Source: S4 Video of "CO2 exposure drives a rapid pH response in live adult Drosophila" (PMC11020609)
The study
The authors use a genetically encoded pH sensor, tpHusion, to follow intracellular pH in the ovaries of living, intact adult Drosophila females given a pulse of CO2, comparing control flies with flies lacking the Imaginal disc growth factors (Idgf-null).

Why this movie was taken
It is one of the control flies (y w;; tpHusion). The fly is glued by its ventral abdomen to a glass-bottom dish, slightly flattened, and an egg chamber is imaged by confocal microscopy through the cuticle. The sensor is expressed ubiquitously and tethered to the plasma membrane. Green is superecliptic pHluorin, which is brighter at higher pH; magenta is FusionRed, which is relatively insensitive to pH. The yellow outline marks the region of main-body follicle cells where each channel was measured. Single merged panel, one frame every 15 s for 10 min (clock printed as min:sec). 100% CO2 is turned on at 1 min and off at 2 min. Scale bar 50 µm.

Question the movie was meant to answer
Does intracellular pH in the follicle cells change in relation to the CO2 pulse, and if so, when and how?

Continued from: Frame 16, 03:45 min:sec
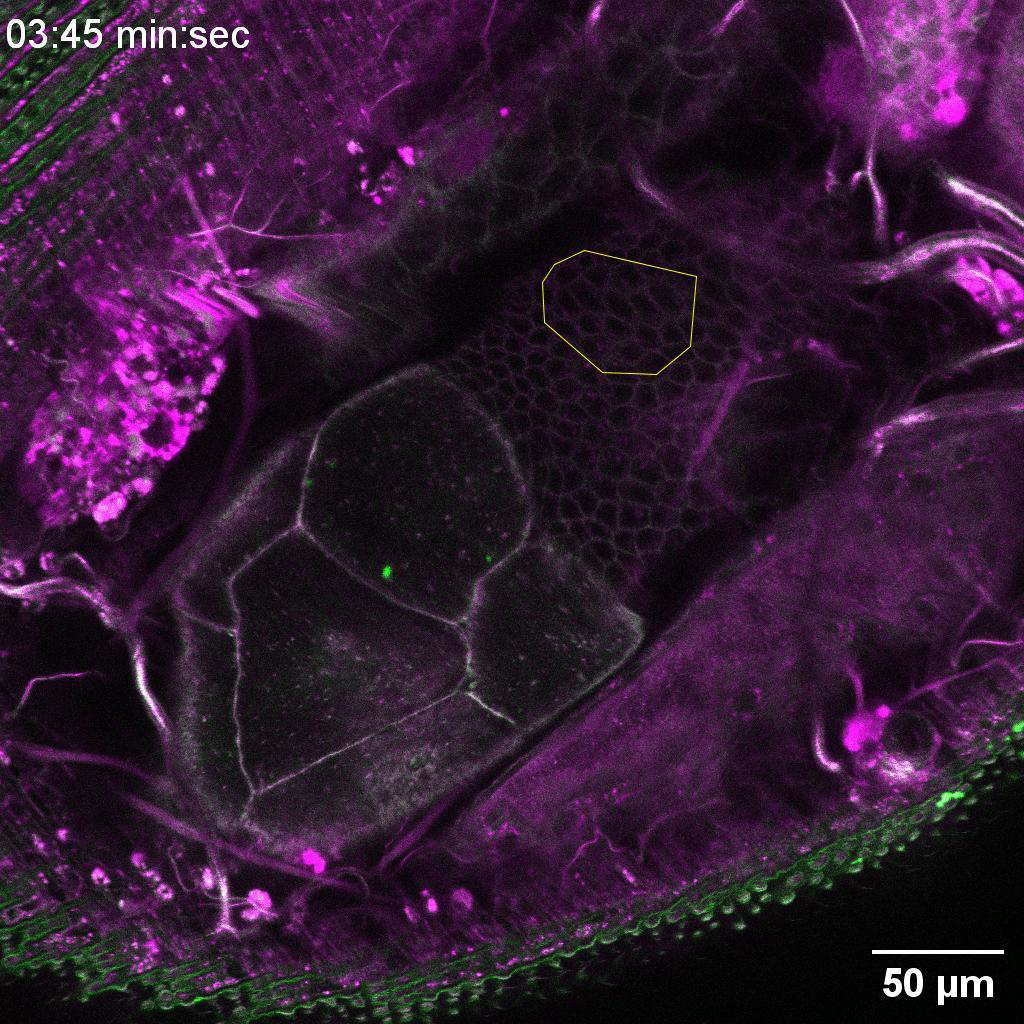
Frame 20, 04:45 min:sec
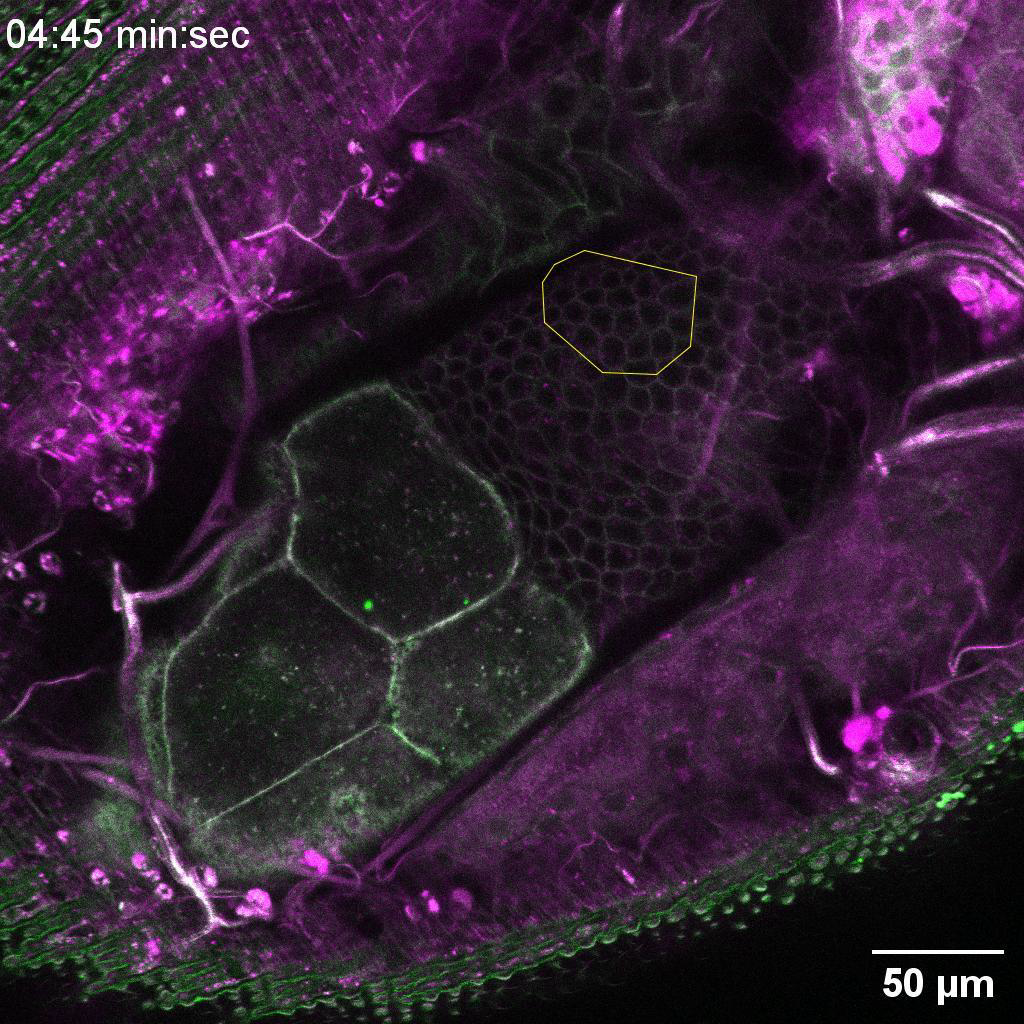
The cells are a little past half-way back from the acid load by 2 min 45 s after gas-off, and pH is still rising. Nurse-cell membranes, which still leaned toward FusionRed at 03:45, reach near balance by 04:30 and turn pHluorin-dominated at 04:45. The neighbouring epithelium follows. Follicle-cell outlines across the sheet, including the measured region, look near neutral but still carry less pHluorin than at rest. They look later than the nurse cells only because nurse cells had the larger pHluorin excess at rest: as a fraction of the whole fall, both have regained about 60% of their pHluorin/FusionRed balance. Continued CO2 loss, with bicarbonate consuming protons, probably drives the shared rise; any acid extrusion remains hidden. The gain spans cells that move differently, so focus is an unlikely cause.

The chamber keeps being worked mechanically: nurse cells slide about 15 µm toward the oocyte, then back past their start by 04:45. From 04:15 their flank is dented where a branched band, trachea or ovarian sheath, meets it. The nurse cell nearer the tip re-expands while the dent persists, suggesting a local tether or pressure point during muscle-driven motion.

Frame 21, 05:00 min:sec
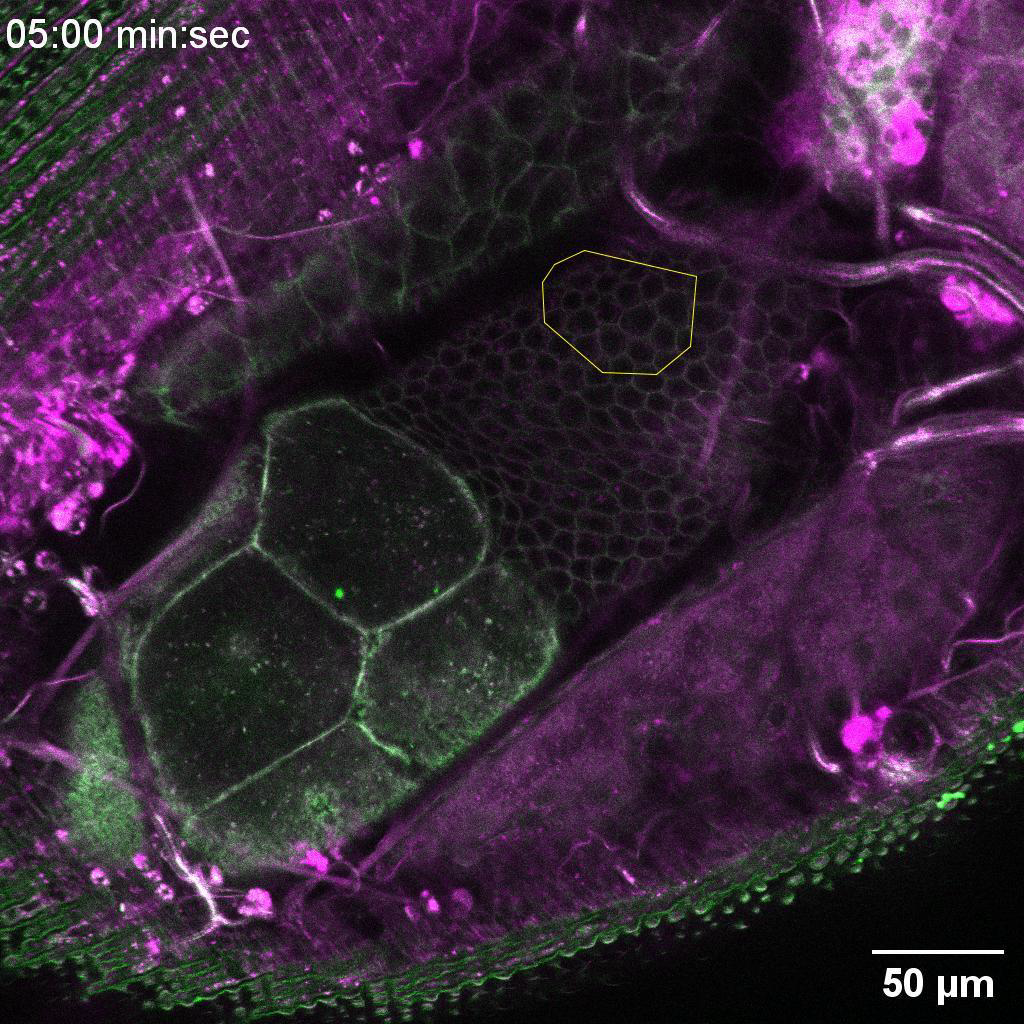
The cells are still recovering steadily three minutes after gas-off. Nurse-cell membranes are pHluorin-dominated, and follicle-cell outlines, including the measured ones, remain near neutral to the eye while their pHluorin climbs by a further few percent of rest in 15 s. That step is small, but it continues the same gradual rise with FusionRed level, and the balance is still only about 70% of rest. A slow, even climb suits continuing CO2 loss through the tracheae, with any help from acid–base transporters not separable here.

The clearer event is mechanical. The nurse-cell cluster slides about 12 µm, partly away from the oocyte end, and the inward-bowed flank of the nurse cell nearest the follicle sheet straightens, though an angle remains where two nurse cells meet. A band now fans onto that angle as a broad wedge, suggesting stretched ovarian sheath, though a tracheal branch remains possible. The neighbouring epithelium also comes into fuller view, its larger cells pHluorin-positive, but the changed optical plane prevents reading that as new alkalinisation.

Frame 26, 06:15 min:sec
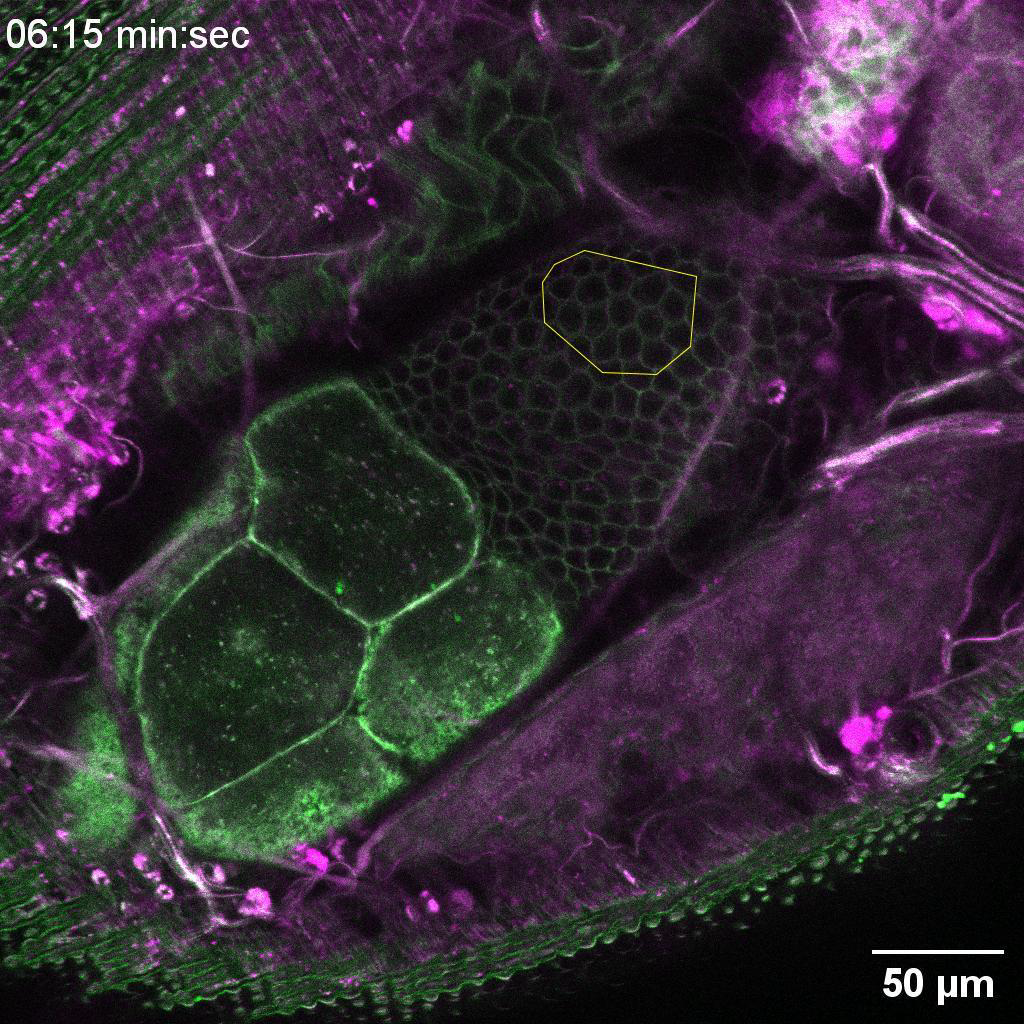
The cells continue to lose their acid load, and by 4 min 15 s after gas-off the follicle cells' pHluorin/FusionRed balance has come back close to its resting level. The change is continuous: in the measured region the balance climbs from about 70% of rest at 05:00 to about 95% by 06:15, and the outlines regain a visible pHluorin signal across the sheet. Nurse-cell membranes and cortex brighten in pHluorin over the same interval, also without a sudden step. The cuticle changes little, so a general gain in detection is unlikely. Further CO2 loss would consume protons. pHluorin itself is still about a fifth dimmer than at the start, because FusionRed has dimmed too, so the balance may make recovery look slightly more complete than it is.

Muscle activity persists. The nurse cells lurch about 9 µm toward the oocyte and return by 05:30, and the flank of the nurse cell nearest the follicle sheet bows inward again from 05:45. The neighbouring epithelium folds into zigzags at 05:30–05:45, stretches at 06:00 and folds again. Such concertina folding suits a muscle-wrapped tube, perhaps gut or oviduct, whose wall carries circular striated muscle (PMC1526757).

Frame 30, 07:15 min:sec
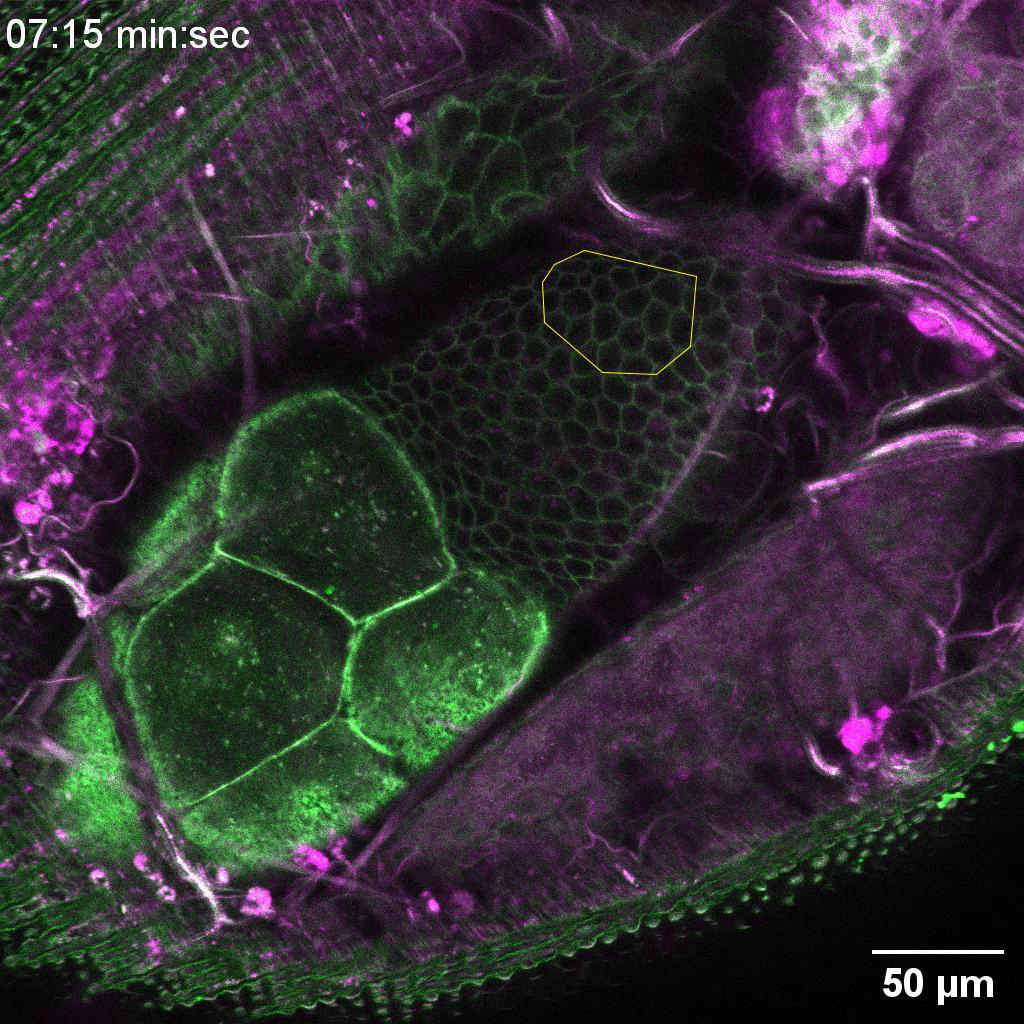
The cells keep drifting alkaline, more slowly than before. Follicle-cell pHluorin in the measured region gains about a tenth between 06:15 and 07:15, and nurse-cell cortex and membranes gain about a fifth. By 5 min 15 s after gas-off most of the acid load is gone, so the remaining change probably reflects the last CO2 leaving plus slower acid–base transport. The follicle cells' pHluorin/FusionRed balance now slightly exceeds rest, but their pHluorin is still below its starting brightness and FusionRed is dimmer than at the start, so an overshoot is not shown.

Muscle-driven squeezing deforms the nurse cells. At 06:30 the nurse cell on the flank beside the sheet is flattened and puncta smear into streaks. The streaks run the same way in neighbouring nurse cells that were scanned at the same moment, so movement of the whole tissue during the scan explains them better than cytoplasmic flow. By 06:45 streaking is confined mainly to the nurse cell nearest the sheet, whose follicle-facing side is dented. By 07:00 the puncta are round again and both cells have re-expanded without obvious volume loss, which argues against nurse-cell dumping. The adjacent folded epithelium has opened into broad polygons, as in a relaxing muscular tube.

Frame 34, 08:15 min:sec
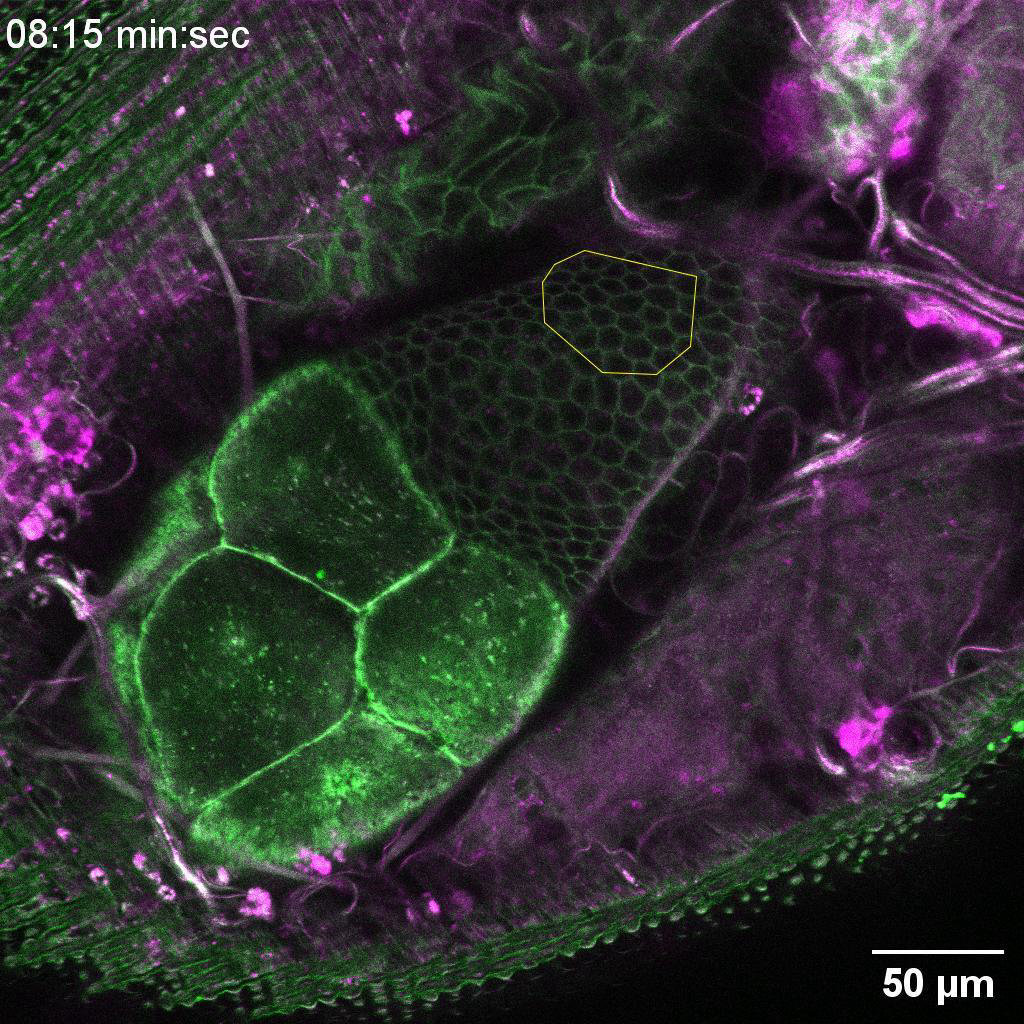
The follicle cells are still recovering slowly rather than settled. From 07:15 to 08:15 pHluorin in the measured region rises by roughly another tenth at unchanged FusionRed and regains about its pre-pulse brightness. Nurse-cell membranes gain a little and keep their strong pHluorin excess. By 6 min 15 s after gas-off most of the added CO2 has probably left, and this last part of the rise may reflect slow washout or acid–base transport. The pHluorin/FusionRed balance exceeds rest, but mainly because FusionRed is about a fifth dimmer than at the start, so this is not good evidence for an alkaline overshoot.

Muscle activity continues to deform the ovary. The nurse-cell patch seen past the fibrous band at the chamber's tip shrinks and leaves view by 08:15, while more of the boundary between two flank nurse cells appears, so the chamber has probably rolled or tilted. The follicle-facing side of the nurse cell nearest the sheet flattens by 08:00, then the cluster shifts roughly 11 µm toward the oocyte by 08:15. Puncta again form short streaks in that cell and its membrane is jagged, both probably from tissue moving during the scan. The adjacent epithelium refolds from broad polygons into zigzags, a further cycle supporting a contractile tube.

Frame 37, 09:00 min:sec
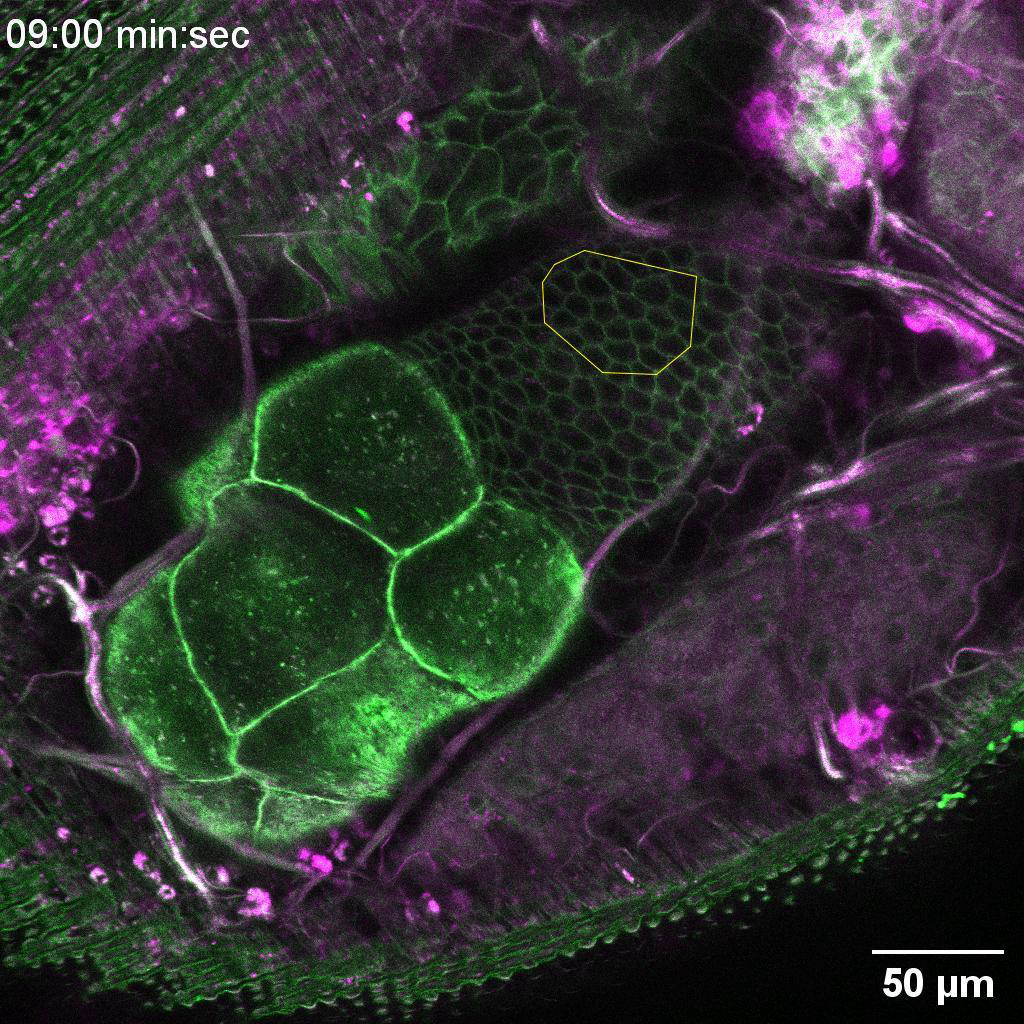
The follicle cells are now close to level seven minutes after gas-off. Since 08:15 pHluorin in the measured region has risen only a few percent more and sits at its pre-pulse brightness, and outlines across the sheet stay pHluorin-positive. Nurse-cell membranes likewise keep their strong pHluorin excess even as they are pushed about, so acid–base balance appears almost steady and independent of the mechanical disturbance.

Muscle activity, probably in the ovarian sheath, delivers one of the larger lurches since the pulse. The nurse-cell cluster barely moves until 08:30, recoils about 20 µm from the oocyte by 08:45, then swings about 40 µm toward it by 09:00. A nurse cell on the tip side and smaller cell profiles at the chamber's tip now come into view, suggesting it has rolled back, while fibrous bands indent its soft margins. At 08:45 a shared membrane appears multiplied while puncta streak in parallel across two nurse cells, as expected when the whole tissue jumps during the scan. The adjacent folded epithelium reopens into polygons, completing another contraction–relaxation cycle.

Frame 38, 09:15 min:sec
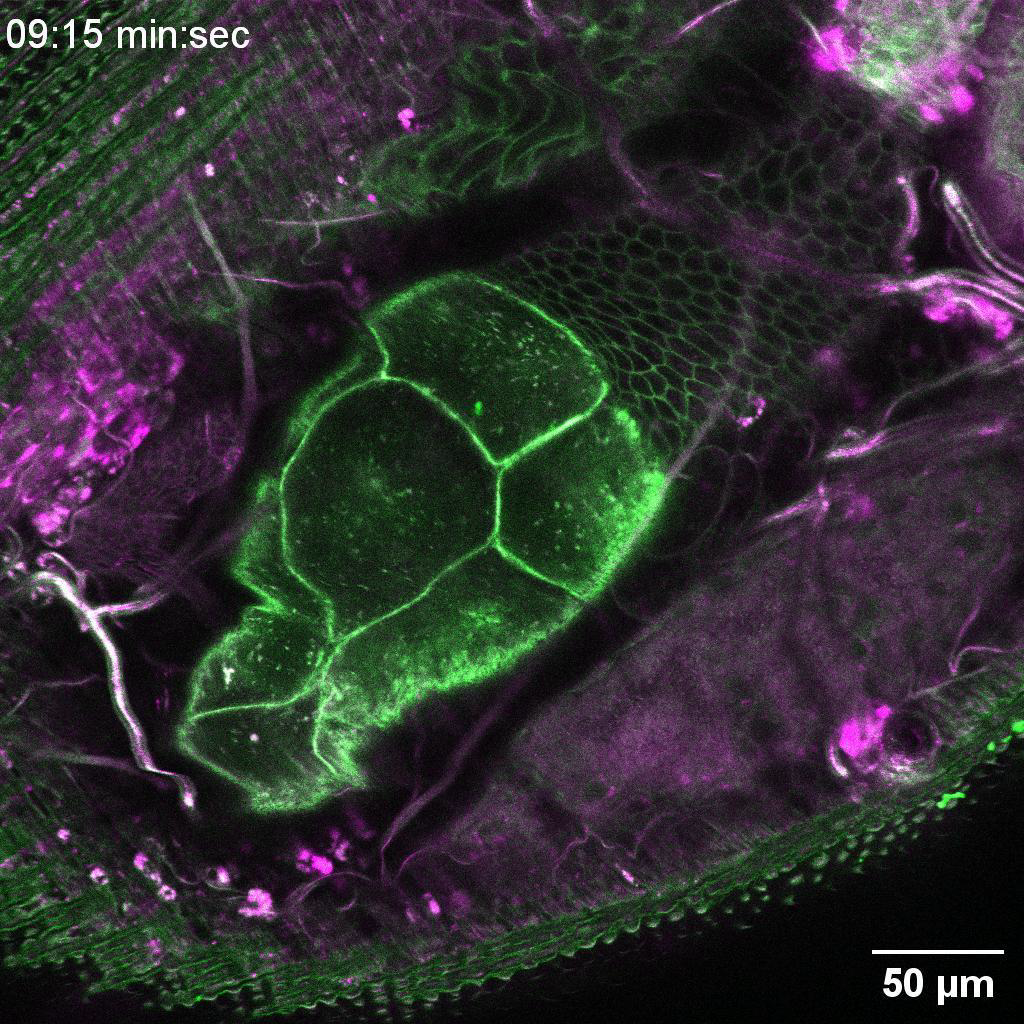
The egg chamber is driven roughly 50 µm farther toward its oocyte end in 15 s, judging by the nurse-cell junctions, one of the largest displacements so far. Follicle cells beside the nurse cells become shorter along the chamber's long axis and are drawn out across it, with visibly smaller profiles, as expected if the advancing cluster squeezes the sheet. This is too fast for cell rearrangement, so it is probably elastic deformation, with some tilt. The sheet slides beneath a strand that barely moves, while a patch of larger, uncompressed epithelial cells appears past a fibrous band, either more follicle cells or a neighbouring chamber. Small nurse cells at the chamber's tip come into fuller view with a crimped flank, and the adjacent tube refolds into zigzags, all consistent with strong muscle contraction.

Follicle-cell outlines and nurse-cell membranes stay pHluorin-positive, so pH appears to hold steady through the squeeze. The measurement outline is absent here, probably because the measured cells moved too far, so this judgement rests on the sheet as a whole.

